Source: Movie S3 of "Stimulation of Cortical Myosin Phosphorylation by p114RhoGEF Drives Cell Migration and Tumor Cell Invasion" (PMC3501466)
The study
The authors use siRNAs to deplete p114RhoGEF or GEF-H1, two exchange factors that activate the small GTPase RhoA, and test what each does in the movement of epithelial sheets and of single tumour cells. The single cells are MDA-MB-231, an invasive human breast cancer line.

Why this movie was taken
It is one of three matching recordings of single cells on non-coated dishes (control siRNA, p114RhoGEF siRNA, GEF-H1 siRNA). This one shows cells transfected with GEF-H1 siRNA. GEF-H1 was already known to stimulate RhoA close to the leading edge, and is included for comparison. It is a single greyscale transmitted-light panel with no fluorescent marker, taken with a 10x objective at 37°C. The caption gives 6 hours in 100 frames, so about 3.6 min per frame; the file has 99 frames. No clock or scale bar is visible in the frames supplied. In such recordings the authors tracked single cells to measure migration distance.

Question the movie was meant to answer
How do single MDA-MB-231 cells depleted of GEF-H1 move on an uncoated surface, how far do they travel, and what shapes do they take?

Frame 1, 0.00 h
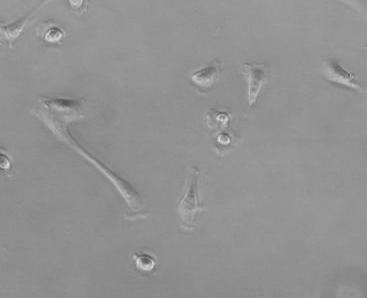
MDA-MB-231 cells migrate singly with a mesenchymal cycle: actin polymerisation pushes a flat lamellipodium forward, integrin adhesions grip the dish (here through whatever serum or secreted matrix has adsorbed), and RhoA-driven actomyosin contraction pulls the body along and frees the tail. GEF-H1, held inactive on microtubules and active once released, switches on RhoA near the leading edge in other cells. Its depletion could therefore disturb how protrusions are matured and steered, or how well the rear retracts. The movie tests which of these shows up in path and shape, though nothing here reports knockdown or RhoA activity in individual cells.

At the start the population is sparse and at mixed stages of spreading. Several cells are already polarised: one near the centre has a broad, thin skirt opposite a narrow end, and another is wedge-shaped. The most extreme stretches into a long thin strand between a thick, thin-fringed end and a flattened region touching what may be a second cell. That could reflect poor tail release, but unmanipulated MDA-MB-231 cells also elongate. Other cells remain rounded and refractile, so weakly spread, and two sit side by side, perhaps recent daughters. Direction of travel cannot yet be read.

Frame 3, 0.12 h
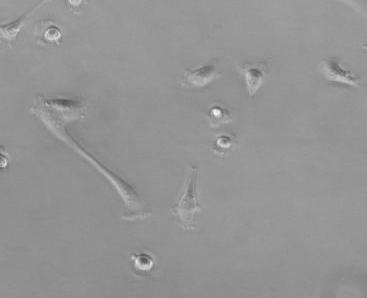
The cells are already working their protrusion and contraction machinery, but unevenly. The wedge-shaped cell keeps its broad margin spread while its pointed end stays out for one frame, then shortens sharply within the next ~3.6 min. This stepwise recoil suggests that tail adhesions let go under actomyosin tension and that the broad side is its front. If this cell is well depleted, RhoA-driven contraction at the rear does not depend wholly on GEF-H1; other activators could supply it.

Its neighbour flattens and pushes a thin fringe out on the side away from it. Of the two small rounded cells, the upper one extends a lobe, withdraws it and then shows a flange on the opposite side, while the lower one puts out a brief bleb-like bulge. They move slightly apart, probing without settled polarity. The long strand stays anchored at both ends, so poor release there remains possible but unproven.

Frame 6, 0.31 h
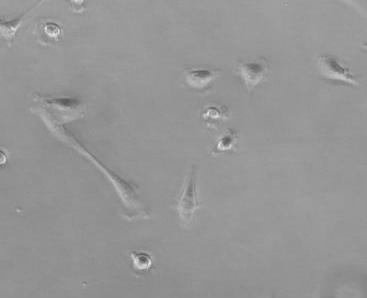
The cells are still testing and discarding protrusions, but the wedge-shaped cell now shows a consistent direction. Its broad front widens into two corners and its body shifts a short way toward that side, while the opposite point narrows to a faint thread. The earlier recoil was therefore only partial: some rear adhesion probably persists as the front advances.

Its neighbour does the opposite, losing its thin fringe by 0.24 h and drawing into a compact half-moon. That lamellipodium probably failed to form lasting adhesions, and the retraction suggests contractility is still available.

Of the small rounded pair, the upper cell loses its intense refractility and keeps thin flanges on more than one side, so it is flattening without one dominant front. The lower cell extends opposite processes and elongates by 0.31 h. The central skirted cell pulls in its side projections but keeps its narrow end attached, and the long strand barely changes. Net displacement remains small, and without the control movie none of this can be assigned to GEF-H1 loss.

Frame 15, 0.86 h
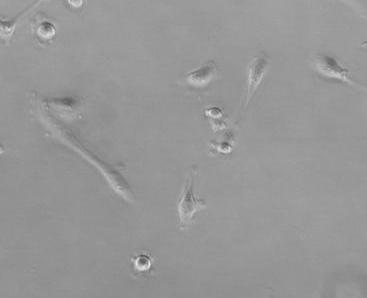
The cells keep protruding and contracting, and one of them turns this into travel. At the strand's lower end the fan collapses by 0.49 h, leaving a blunt tip; the thick body there then moves about one rounded-cell diameter back toward the opposite end by 0.86 h, while a small fringe starts on its flank. Adhesions at the fan evidently let go, probably under actomyosin tension, although loss of protrusion alone could contribute. The strand's other end hardly moves, so the lower body may be a separate cell lying along it.

The wedge-shaped cell narrows into a spindle and its point lengthens markedly, well beyond any forward shift of the body. That point is therefore probably extending actively rather than just trailing, so my earlier front-rear assignment was premature. Its neighbour alternately spreads and rounds up within minutes, ending spread again with a new corner.

The small pair swap lobes from side to side around refractile bodies; the upper cell's flattening did not last. By 0.86 h their lobes face each other, without clear contact. In these cells protrusion is active but poorly stabilised in one direction, which weak adhesion to uncoated plastic could also explain.

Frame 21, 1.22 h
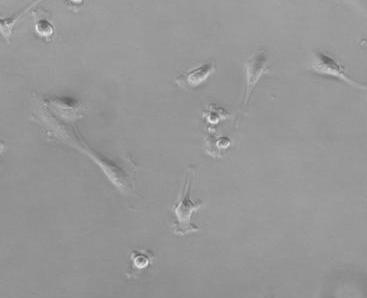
The cells remain contractile and protrusive, but most spend this activity changing shape. The central skirted cell shows some directed movement: its body shifts slightly away from the still-attached narrow end and the neck thins, while the opposite edge fans out by 1.22 h. Side projections come and go, so competing protrusions are being discarded. The lasting neck suggests that rear adhesions resist traction, but delayed release alone cannot be assigned to GEF-H1 loss.

The thick lower body of the strand travels farther, about another half of a rounded-cell diameter toward the opposite end, after briefly extending its tip near 0.98 h. It then sustains a thin fringe along one flank, probably a new Rac-driven front replacing the collapsed fan. The wedge-shaped cell's thread reaches close to the lower small cell by 0.92 h, then largely withdraws; the dark lobe I gave that small cell may have been this thread's tip. Contact repulsion is possible, but contact is not resolved.

The upper small cell cycles lobes around its body to surround itself with several, still without a dominant front, while the half-moon cell holds a new one-sided fringe from about 1.10 h.

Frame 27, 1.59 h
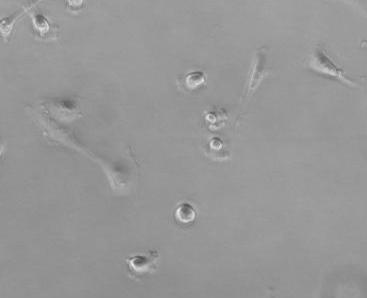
The central skirted cell abandons its polarity and rounds up completely, probably to enter mitosis. Its fan and side projections go first, over 1.29-1.35 h; the neck then shortens rapidly and is gone by about 1.47 h, leaving a smooth, refractile sphere by 1.53 h. In other cells, mitotic rounding combines adhesion disassembly with RhoA-driven cortical tension, activated by Ect2 (PMC3763371), so GEF-H1 loss need not prevent it. The absence of obvious blebbing makes apoptosis less likely, but chromosomes are not resolved and simple detachment remains possible; division would settle it. The neck I read as resisting traction was therefore releasable.

The strand's lower body keeps its flank fringe, rounds out and turns toward it, showing a dark central region and a flat fan by 1.59 h. It now looks like a separate cell with its own front, joined to the strand only by a narrow neck. The wedge-shaped cell slims further and keeps a fine thread out. The half-moon cell elongates, then rounds again, whereas the lowest cell flattens from a round body with a side lobe. In the other cells, shape still changes more than position.

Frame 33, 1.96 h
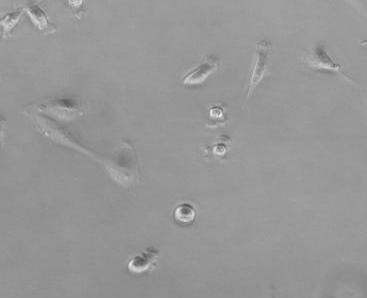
The half-moon cell breaks its repeated spreading and rounding and establishes a long axis. It goes from compact to a spindle within one frame by 1.65 h, with thin protrusions at both ends by 1.71 h; by 1.96 h only the end facing the wedge-shaped cell keeps one. The opposite end has drawn in and the body has shifted slightly forward, so one front may be winning, probably through local Rac activity against contraction at the rear.

The wedge-shaped cell pulls in most of its long thread, mainly around 1.71-1.78 h, while its blunt end edges forward. This favours my original front-rear assignment over active thread extension.

The strand's lower body loses its fan by 1.65 h, then builds a thin lamella along the same flank by 1.90-1.96 h and edges toward it. A front rebuilt in the same place suggests that this probable separate cell is keeping its direction. The round cell at the field corner becomes oblong and reaches its neighbour's process. The small pair's lobes still circulate, although their bodies separate somewhat. The rounded cell stays spherical for over 25 min, compatible with mitosis, but has not divided.

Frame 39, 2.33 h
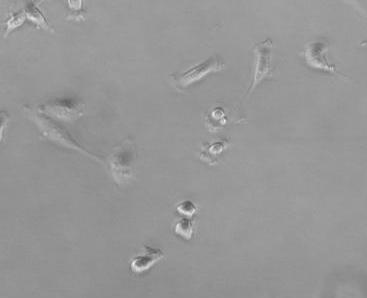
The rounded cell divides, confirming that its rounding was mitotic. It stays spherical through 2.14 h, elongates by 2.20 h and is cleaved into two abutting daughters by 2.27 h, so elongation and furrowing take only about 7 min after roughly 40 min as a sphere. The bulges at its ends by 2.20-2.27 h probably relieve pressure as the equatorial actomyosin ring contracts. In other cells, Ect2 starts RhoA activation at the furrow, and GEF-H1 has also been implicated in cytokinesis. If this cell is well depleted, furrow ingression can proceed without normal GEF-H1 levels; final abscission is not resolved.

The half-moon cell lengthens and, from about 2.14 h, spreads a new fringe at the end it had drawn in. It now protrudes at both ends, so my suggestion that one front was winning looks premature. The long strand's neck thins as its lower part becomes more compact, consistent with tension or with two touching cells. The small pair still barely travel, although the lower one now holds its lobe on one side.

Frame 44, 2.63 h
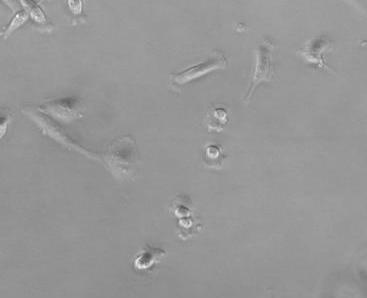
The two daughters leave cytokinesis and start to respread. Their bulges smooth out by 2.39-2.45 h, and by 2.51 h each puts a thin fringe out on the side away from its sister. The lower daughter's becomes a ruffled lamella by 2.63 h. Falling mitotic cortical tension and renewed Rac-driven actin assembly at the former poles probably underlie this, and the opposed fronts suggest polarity inherited from division. The refractile bodies still abut, so a midbody may tether them, although it is not resolved. They now look much like the small rounded pair, which strengthens the idea that those two are recent daughters and that their slow travel may partly reflect incomplete respreading.

The wedge-shaped cell extends its thread toward the upper small cell again, holds it through 2.57 h, then shortens it sharply by 2.63 h. With little body advance, this repeated cycle favours active probing over simple tail dragging. The lower end of the long strand rebuilds a broad, thin lamella, and the half-moon cell stays elongated with fringes at both ends, going almost nowhere.

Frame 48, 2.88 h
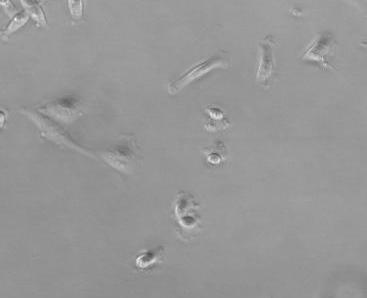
The two daughters move from rounded remnants of division into real spreading. The upper one loses refractility first, around 2.69-2.76 h, and fans a lamella along its flank by 2.82 h. The lower one follows, keeping its fringe on the far side. By 2.88 h they form one low, almost continuous outline, with their boundary and any midbody unresolved. This probably reflects fresh integrin adhesions and relaxing cortical tension; if knockdown is effective, post-mitotic respreading proceeds without normal GEF-H1 levels.

The wedge-shaped cell re-extends its thread, thinning and lengthening it to 2.76 h, then withdraws it fully within one frame, leaving a short, blunt rod. Such speed suggests adhesion failure under tension, so rapid retraction remains available. The body barely advances.

In the small pair, the lower cell swaps its lobe to face its neighbour as its body shifts away, so its earlier one-sidedness did not last. The long strand again loses its broad lower lamella, while the half-moon cell stays elongated and curves slightly.

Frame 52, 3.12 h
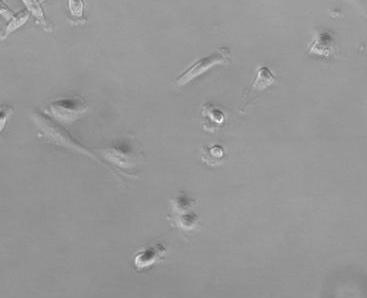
Two cells release a rear end in this interval. The wedge-shaped cell turns shape change into travel by a protrude-then-release step. It spreads a thin lamella on its thread-forming side by 2.94-3.00 h while the opposite end tapers to a point by 3.06 h. That point then lets go within one frame, and the body recoils into a compact triangle, carried well toward the small pair with a new fine thread ahead. Stretching followed by sudden shortening fits actomyosin tension overcoming rear adhesions, so the thread side led here, against my restored front-rear assignment. The tapered cell near the field edge loses its long tail between 2.88 and 2.94 h, leaving a small refractile knob, and its body moves on away from the vacated site. If depletion worked, fast tail release persists, perhaps through other RhoA activators.

The long strand draws in its upper tip, and a thin process now runs past the flattened lower body, favouring two touching cells. The half-moon cell pulls in its lower end while its other end fans slightly. The two daughters show separate bodies again as their fringes shrink, so respreading is reversible. The small pair's lobes swing from facing each other to a shared side, still with little net movement.

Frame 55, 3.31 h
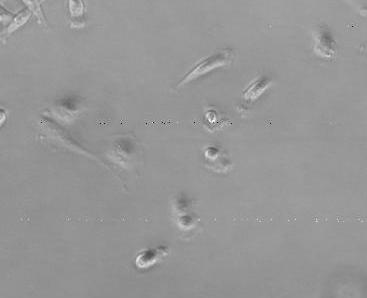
The wedge-shaped cell follows its release step with a new front, turning its leading thread into a thin fan by 3.18 h. Its body then lengthens toward that fan and becomes a rod by 3.31 h, as the fan shrinks to a ruffled tip. This supports the thread side as the leading end: the thread probably explores first, then branched actin broadens it and traction draws the body in. The gain is still small.

The small pair's lobes sweep from one flank, underneath, to the other, in the same direction in both cells, while the refractile bodies shift the opposite way. Actin assembly is probably travelling around the periphery without a fixed front.

The long strand's thin process now runs clear of the lower body, which has its own curved lamella, so these are almost certainly two cells: one holding a long tail, and one that has travelled along the strand and out to its side. The lower body's earlier fringes on that flank were therefore probably its own leading edge. The half-moon cell's unfanned end tapers to a point, perhaps becoming its tail.

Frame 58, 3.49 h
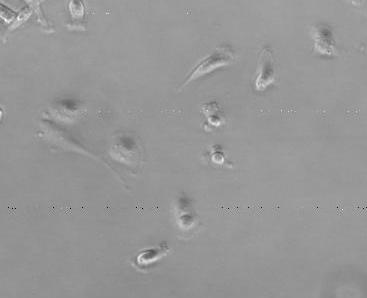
The wedge-shaped cell reverses polarity with another quick step, about as large as the one at 3.12 h. Its ruffled tip near the small pair narrows by 3.37 h, and by 3.43 h the opposite end has thrown out a long, thin lamella, stretching the cell between two attachments. The old front then lets go within one frame, and the body recoils toward the new lamella. Rac-driven actin assembly probably switched ends, then actomyosin tension broke the former front's adhesions. Contact repulsion from the upper small cell could have triggered this, but no touching is resolved. The thread side therefore led only briefly: this cell has no fixed front, so its steps partly cancel.

In the upper small cell the lobe continues around from below to the top as the refractile body swings down, supporting a travelling protrusion. The lower one loses most of its lobe, then restarts above. The cell beside the long strand's process rounds its outline and spreads a fringe on the far flank, and the lowest cell gains one opposite its side lobe.

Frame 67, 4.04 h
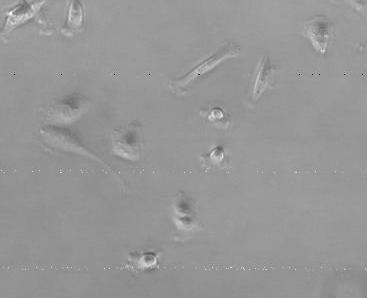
The half-moon cell turns its presumed tail into a second front. By 3.67 h its tapered end sends out a fine thread, which broadens from 3.73 h into a two-cornered fan, while the opposite end keeps its own fringe. The cell stretches into a straight rod instead of travelling, so I was wrong to expect a tail there. Both ends probably sustain Rac-driven assembly and adhesion, and their pulls oppose each other.

The wedge-shaped cell reverses again. It throws a thin lamella back toward the small pair by 3.73 h, elongates into it by 3.86 h, then narrows the fan to a tip by 4.04 h as its body and rear follow modestly. Returning this way weakens my contact-repulsion idea.

The lowest cell withdraws its side lobe and rounds behind a fringe on the other side. The small pair also relocate lobes, but irregularly, so steady circulation looks too simple. Repeated switching of protrusion sites, rather than failed retraction, best explains the limited travel of these cells; without the control it cannot be attributed to GEF-H1 loss.

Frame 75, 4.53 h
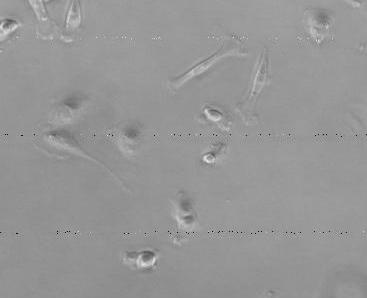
The wedge-shaped cell finally keeps one front for a while, but this lengthens it rather than moving it. Its tip shortens briefly at 4.10 h, then spreads into a fan by 4.22 h that remains on the small-pair side and has two corners by 4.53 h. The opposite end draws out to a point while the body hardly moves, so traction is probably stretching the cell against rear adhesions that have not yet released. At 4.47 h a faint strand seems to join this fan to the upper small cell; by 4.53 h they look separate and the fan is still spread. Brief contact is therefore plausible, with no immediate collapse, which further weakens contact repulsion.

The half-moon cell splits its upper front: one branch bends toward the wedge-shaped cell as a tapered process while a faint fringe remains, and its lower fan narrows. This looks like competing protrusion sites, perhaps a prelude to turning.

The lower small cell extends a longer lobe by 4.53 h as its refractile body shifts away. By contrast, the tapered cell near the field edge advances by more than half a rounded-cell diameter, its broad side leading and its pointed rear shortening: front and rear are better coordinated here. The cell beside the long strand also creeps on while becoming more compact.

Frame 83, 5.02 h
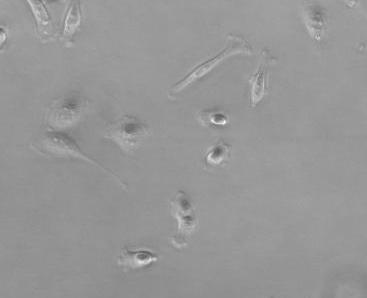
The wedge-shaped cell lets go at one end and then the other, so two successful releases produce little travel. Its drawn-out rear snaps in by 4.59 h while the fan near the small pair holds, confirming that traction was stretching it against rear adhesions. It then extends back toward the vacated side and is a straight rod again by 4.78-4.96 h. Between 4.96 and 5.02 h the former front collapses, and the body recoils toward the opposite end, now ruffled and cornered. Actomyosin tension probably breaks whichever end adheres less strongly, so release machinery is intact but front identity is not maintained.

The half-moon cell rebuilds its split upper front into a two-cornered fan by 4.59 h and keeps it, while its lower end stays narrow. I was wrong to read the split as a prelude to turning.

The upper small cell still swaps lobes from side to side, but the lower one becomes less refractile with a fringe around much of its body, so it may be starting to flatten. The lowest cell also flattens and tapers opposite its lobe.

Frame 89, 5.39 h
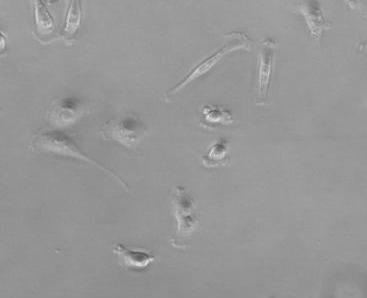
The wedge-shaped cell reverses yet again, extending toward the small pair from an end that stays attached. After recoiling, it gathers into a teardrop by 5.14 h. Within one frame its blunt end then pushes out, and the cell becomes a rod by 5.20 h, tipped with a thin fan little wider than its body that it keeps as it straightens. Renewed actin assembly probably restarts protrusion where the front had just collapsed. Any adhesion or matrix left there could favour this reuse, but that is a guess.

The small pair become more active without travelling. The upper cell replaces its single lobe with protrusions on both sides by 5.20 h and refractile knobs by 5.27 h; ruffles or blebs are possible. The lower one builds a knobby lobe above by 5.33 h, then largely withdraws it as a broad fringe forms beneath. It stays refractile, so my suggestion that it was flattening was premature.

The half-moon cell keeps its fan but gains little ground. The two daughters remain together about 3 h after cleavage.

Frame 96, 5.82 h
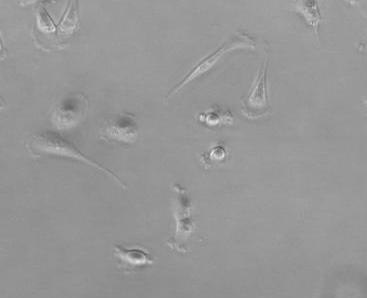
The wedge-shaped cell now turns its reused front into one of its clearest steps. By 5.45-5.51 h its small fan toward the small pair throws out a broad, very thin lamella. By 5.63 h the opposite end has drawn in and the body is moving forward, and by 5.69 h the cell has become a wedge with a wide, curved front and a narrow rear. Probably the new lamella gained adhesions first, then actomyosin tension freed most of the old end; the faint thread left there may be a retraction fibre. Protrusion, traction and release can therefore act in sequence in this population, though whether this cell is well depleted is unknown.

At the field corner two cells come side by side, their lamellae merging into one outline and their bodies meeting by 5.82 h. They keep protruding together, so contact does not stop them, though their rears are out of view.

The half-moon cell stays stretched, its two-cornered fan merely narrowing by 5.82 h. The small pair still trade lobes without travelling: the lower cell loses its upper lobe after 5.63 h and keeps a ragged fringe below, while the upper retains knobs on both sides. The two daughters are still joined in outline about 3.5 h after cleavage, but their bodies edge apart.

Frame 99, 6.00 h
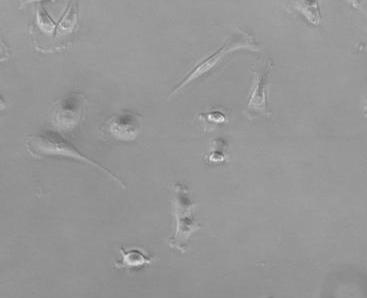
The cells end the recording still redistributing protrusion and contraction, and even the wedge-shaped cell's clear step is not sustained. Its wide curved front flattens by 5.94 h and shrinks to a short two-cornered edge by 6.00 h, while the rear thread draws in and that end thickens. Lamellipodial assembly is probably fading at the front before polarity is consolidated, though another reversal is unproven.

The tapered cell, now at the field edge, loses its second tail, mostly between 5.94 and 6.00 h, with a thin fringe opposite, again consistent with rear release under actomyosin tension. It has kept one general direction for 6 h. The lower small cell drops its ragged lower fringe and raises a lobe toward its neighbour as its refractile body shifts away; the upper one loses its knobs on one side. The daughters sprout a side projection but remain together.

Across 6 h, protrusion, retraction and division all occur. Front switching keeps net travel to about one rounded-cell diameter or less in most cells followed, whereas the tapered cell and the one that left the strand each cover more than three. In the matching control recording, followed cells mostly end two to three diameters away, although reversals, long tails and two-fronted rods occur there too. That fits reduced net travel after GEF-H1 siRNA, but one field per condition cannot prove it.

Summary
Single MDA-MB-231 cells move by extending actin-based protrusions, gripping the dish and contracting to free the rear. Here all these steps occur, but in most cells they are poorly coordinated in direction. The wedge-shaped cell releases an end in single frames (3.12, 3.49, 5.02 h), steps forward by 5.69 h, yet reverses repeatedly and finishes less than a cell length from its start. The half-moon cell becomes a spindle at 1.65 h and then stays stretched between two protrusive ends. The small rounded pair swap lobes throughout and barely move. The central cell rounds by 1.53 h, divides by 2.27 h, and its daughters respread in place.

Two cells do travel. The one at the strand's lower end leaves its old fan by 0.49 h, moves along the strand and then out to its side as a separate cell; the tapered cell sheds its tail at 2.94 h and again by 6.00 h. If knockdown worked, contraction, release and cytokinesis persist, probably with other RhoA activators.

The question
The movie answers this largely for shape and partly for distance. Taking a rounded mitotic cell as the unit, seven of nine followed cells end within about one diameter of their start, while two cover about three and a half. Reversals make path length several times net displacement in most. In the matching control field, eleven followed cells end about two to five diameters away (median nearly three, against under one here) and cover roughly twice the path; in the p114RhoGEF field most cells also travel far, but two small rounded ones stay put. This fits shorter net travel after GEF-H1 siRNA, but it is one field per condition, the control is more crowded and knockdown is not shown. There is no scale bar, so micrometres are not given. Shapes include small lobed spheres, wedges, bipolar spindles (2.88, 6.00 h), fringed broad cells and a body with a long, thin tail (4.53, 6.00 h). Controls also show reversals, long tails and two-fanned rods, so none of these is specific to GEF-H1 loss.

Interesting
1. The wedge-shaped cell repeatedly reuses opposite ends as fronts (3.43-5.69 h). Long-lived adhesions might bias reuse: in other work, GEF-H1 depletion slowed adhesion turnover in this cell line (PMC7399486). The switching is clear; the cause is a guess. Rac and RhoA biosensors with paxillin imaging, on uniform or micropatterned matrix, would test it.

2. The small pair remain refractile for 6 h, whereas the known daughters are flattening by 2.88 h, so recent division is unlikely to explain them. GEF-H1 depletion reduced spreading in PC3 cells (PMC3376739), but two similar small, stationary cells in the p114RhoGEF field show that this form is not specific to GEF-H1 loss. Poor adhesion, damage or unusually small cells are possible. Integrin and viability staining, DNA content and replating on collagen would separate these.

3. The daughters remain together about 3.7 h after cleavage, though their bodies edge apart after 5.39 h and have protrusions at opposite outer ends by 6.00 h. Delayed abscission, adhesion or simply slow movement could explain this; GEF-H1 has been implicated in cytokinesis. The association is clear, a bridge is not. Midbody and membrane imaging across many control, depleted and rescued divisions would decide.

